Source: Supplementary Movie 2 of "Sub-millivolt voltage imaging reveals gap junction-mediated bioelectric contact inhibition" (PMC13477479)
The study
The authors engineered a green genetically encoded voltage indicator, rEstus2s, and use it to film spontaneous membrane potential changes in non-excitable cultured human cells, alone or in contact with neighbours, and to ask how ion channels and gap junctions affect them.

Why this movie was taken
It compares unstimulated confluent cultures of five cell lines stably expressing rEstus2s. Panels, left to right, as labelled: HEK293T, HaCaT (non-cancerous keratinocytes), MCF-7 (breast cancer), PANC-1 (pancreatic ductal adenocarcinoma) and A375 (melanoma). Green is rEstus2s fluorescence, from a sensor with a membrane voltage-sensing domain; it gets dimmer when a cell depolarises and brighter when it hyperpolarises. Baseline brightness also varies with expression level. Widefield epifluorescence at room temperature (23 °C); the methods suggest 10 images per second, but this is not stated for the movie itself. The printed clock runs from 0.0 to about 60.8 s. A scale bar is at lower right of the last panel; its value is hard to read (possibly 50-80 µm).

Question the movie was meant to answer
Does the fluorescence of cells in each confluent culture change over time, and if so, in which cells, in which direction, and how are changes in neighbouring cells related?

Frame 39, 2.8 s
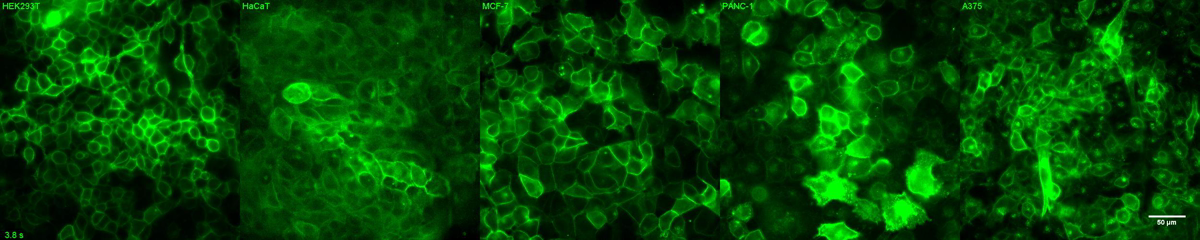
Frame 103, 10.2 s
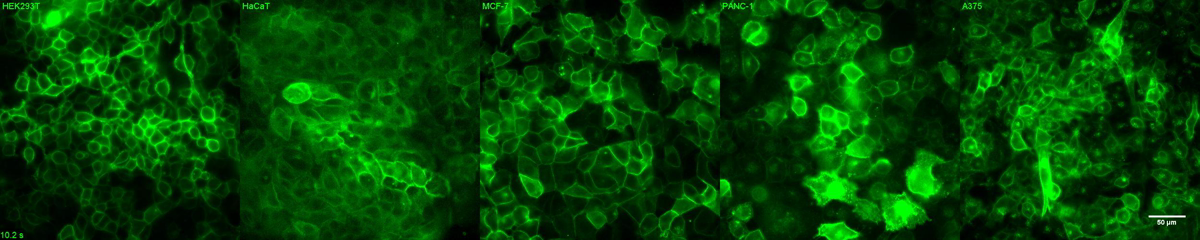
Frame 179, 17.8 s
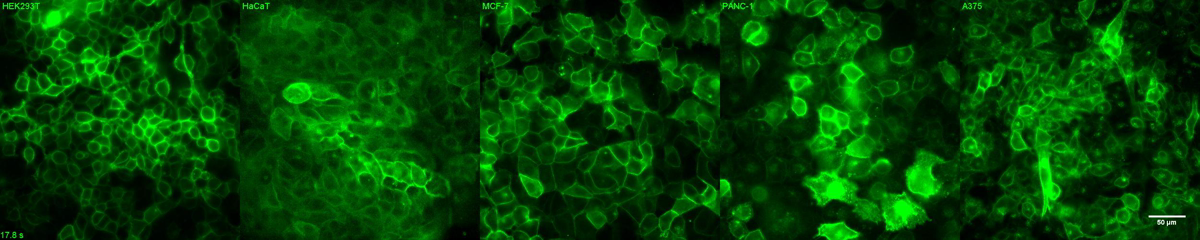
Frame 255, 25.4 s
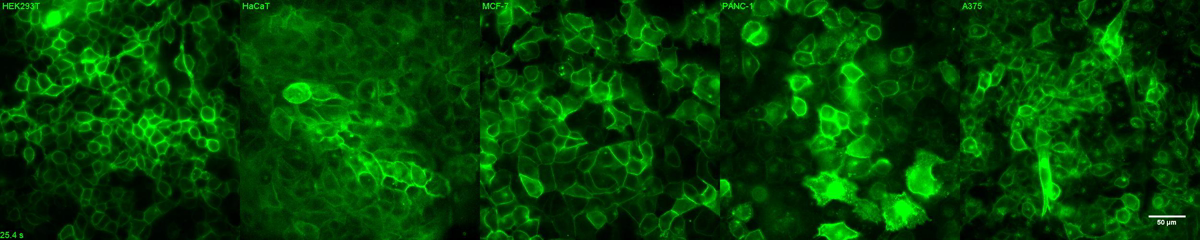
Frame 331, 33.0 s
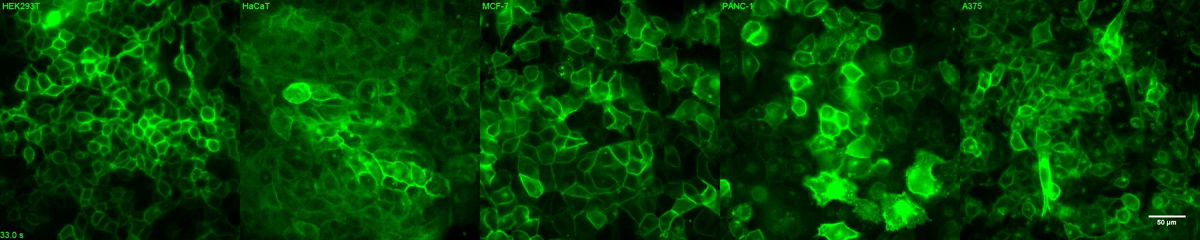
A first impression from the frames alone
Unstimulated pancreatic cancer cells share a hyperpolarising rhythm with a period of about 9 s. Seen: seven shared brightenings, half-way up at about 3.4, 12.0, 20.8, 30.2, 39.6, 48.8 and 57.8 s. The intervals are 8.6-9.4 s, and the first four cycles show a fast rise and a slower decline. Other PANC-1 cells do not follow, so the lamp is not the cause. Known: brightening of rEstus2s means hyperpolarisation. Inference: the near-constant interval needs a process with recovery or delayed feedback, such as a Ca2+ oscillation gating K+ channels, rather than random channel openings. Periodic closure of a depolarising leak would look the same. A multicellular voltage pacemaker in a carcinoma line is the most unexpected behaviour here.

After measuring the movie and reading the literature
Pancreatic cancer cell patch shares a 9-second rhythm
In one resting field of human pancreatic cancer cells, a patch of about 14 sampled spots brightened together, a sign of becoming electrically more negative, seven times in a minute at about 9-second intervals; the authors already describe this as slow oscillations in coupled sub-networks but do not give its timing or cause.

First, what could not be tested. There is one PANC-1 field, 61 s long, without Ca2+ imaging or drugs in these cells. The cause of the rhythm, and whether it repeats, are therefore open.

The observation itself stands. The spiky spread cell brightens seven times, with half-rise at 3.3, 12.0, 20.8, 30.2, 39.4, 48.9 and 57.7 s; the six intervals average 9.05 s with SD 0.35 s. As rEstus2s brightens on hyperpolarisation, these are read as hyperpolarisations. The first four cycles rise faster than they fall, the fifth hardly does. None of 16,000 smooth-noise surrogates matched the regularity, although seven cycles remain few.

The rhythm belongs to a patch, not to the culture. Of 53 hand-placed regions outside the spiky cell, 13 follow it strongly, 9 partly and 31 do not. Amplitude is largest in the spiky cell and tends to fall with distance (Spearman -0.59, p 0.035, 13 regions, not independent). No cell is resolved as leading. Some facts do not fit simple spread from one cell: two regions next to the spiky cell barely follow, and a right-hand cell that does not visibly touch it does. Coupling must be patchy or pass through dim cells.

Artefacts do not explain it. There is no frame shift, the background is flat, and a bright cell near the spiky one has a slope of only 0.03-0.05. Two duplicated frame pairs cause a late glitch only. Glare may add to faint regions. The same scan found no cellular rhythm in the other four lines or in the four knockout HEK293T panels.

A voltage oscillator shared through gap junctions is the best reading; Panc-1 pairs are strongly coupled on average. A Ca2+-KCa3.1 loop is plausible: Panc-1 expresses KCa3.1, Ca2+ buffering quiets KCa3.1-driven fluctuations in HEK293T knockouts, and such cycles are described in glioblastoma. Periodic closure of a depolarising conductance, or a collective network mode, fits the film as well. 'Pacemaker' is a hypothesis.

The paper already reports the phenomenon, citing this movie: coupled Panc-1 subsystems 'that generated slow oscillations', repeated to the reviewers. It gives no period or mechanism in what I read, and Fig. 5c does not show the rhythm. Outside it, the nearest is partly synchronised hyperpolarising activity in breast cancer cells (PMC9652252). What is left as new is measurement of a reported effect in one field.

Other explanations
1. Periodic closure of a depolarising conductance (about 25%). For: same sign; Panc-1 shows mixed depolarising and hyperpolarising events. Against: nothing measured. 
2. Another feedback oscillator, or a collective network mode without one driver (about 25%). For: no leader resolved, patchy followers, authors suggest preferred oscillatory modes. Against: amplitude peaks in one cell. 
3. Chance regularity of random openings (about 5%). For: only 7 cycles, 1 field; fluctuations are modelled as stochastic. Against: 0 of 16,000 surrogates, though only one family of noise was tried. 
4. Scattered light from one oscillating cell. Rejected as main cause: bottom cell slope 0.03-0.05; gap to the right cell 10 raw units against 66 inside it. Cannot be excluded in faint regions such as (80,140). 
5. Lamp, focus, drift or looped frames (under 3%): checks. 
6. Cell movement or pH effect on the sensor (about 3%): hard to reconcile with a 0.8 s rise shared across cells, but not directly tested.

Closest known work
Nearest: PMC13477479 (source, opened), the same movie and the same claim. Left as new: the numbers only (9.05 s, CV 0.039, waveform, 13 of 53 regions following, amplitude gradient). 
PMC9652252 (opened at keyword passages): MDA-MB-231 cells show hyperpolarising blinks and waves, partly synchronised, inhibited by TTX and Ca2+-activated K+ channel blockers; differs in cell type, and no regular period was stated in the passages read. 
PMC11132041 (opened at keyword passages): rEstus fluctuations correlated across coupled HEK293T and A375 cells; no PANC-1 or rhythm in the passages returned. 
PMC6213908 (review, opened at keyword passages): Ca2+ oscillations cyclically activating KCa3.1 in glioblastoma; stimulus-driven, not a coupled carcinoma sheet. 
PMC9323718 (search listing only, not opened): TRPC1 in PANC-1.

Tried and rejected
Lamp flicker, drift, saturation, looped frames, glare and smooth noise. A travelling wave or time leader could not be tested below 0.2 s. Measurements against the reading: 31 of 55 regions do not follow; two beside the spiky cell do not; one separate-looking cell does; a faint region is out of order in the amplitude gradient; cycle 5 loses the fast rise, slow fall shape. The periodicity scan found the PANC-1 patch (21% of bright area) and nothing cellular in 8 other panels. Nine searches found no PANC-1 voltage rhythm outside the source paper; this does not prove absence. Millivolts were not estimated because the movie is display-scaled.

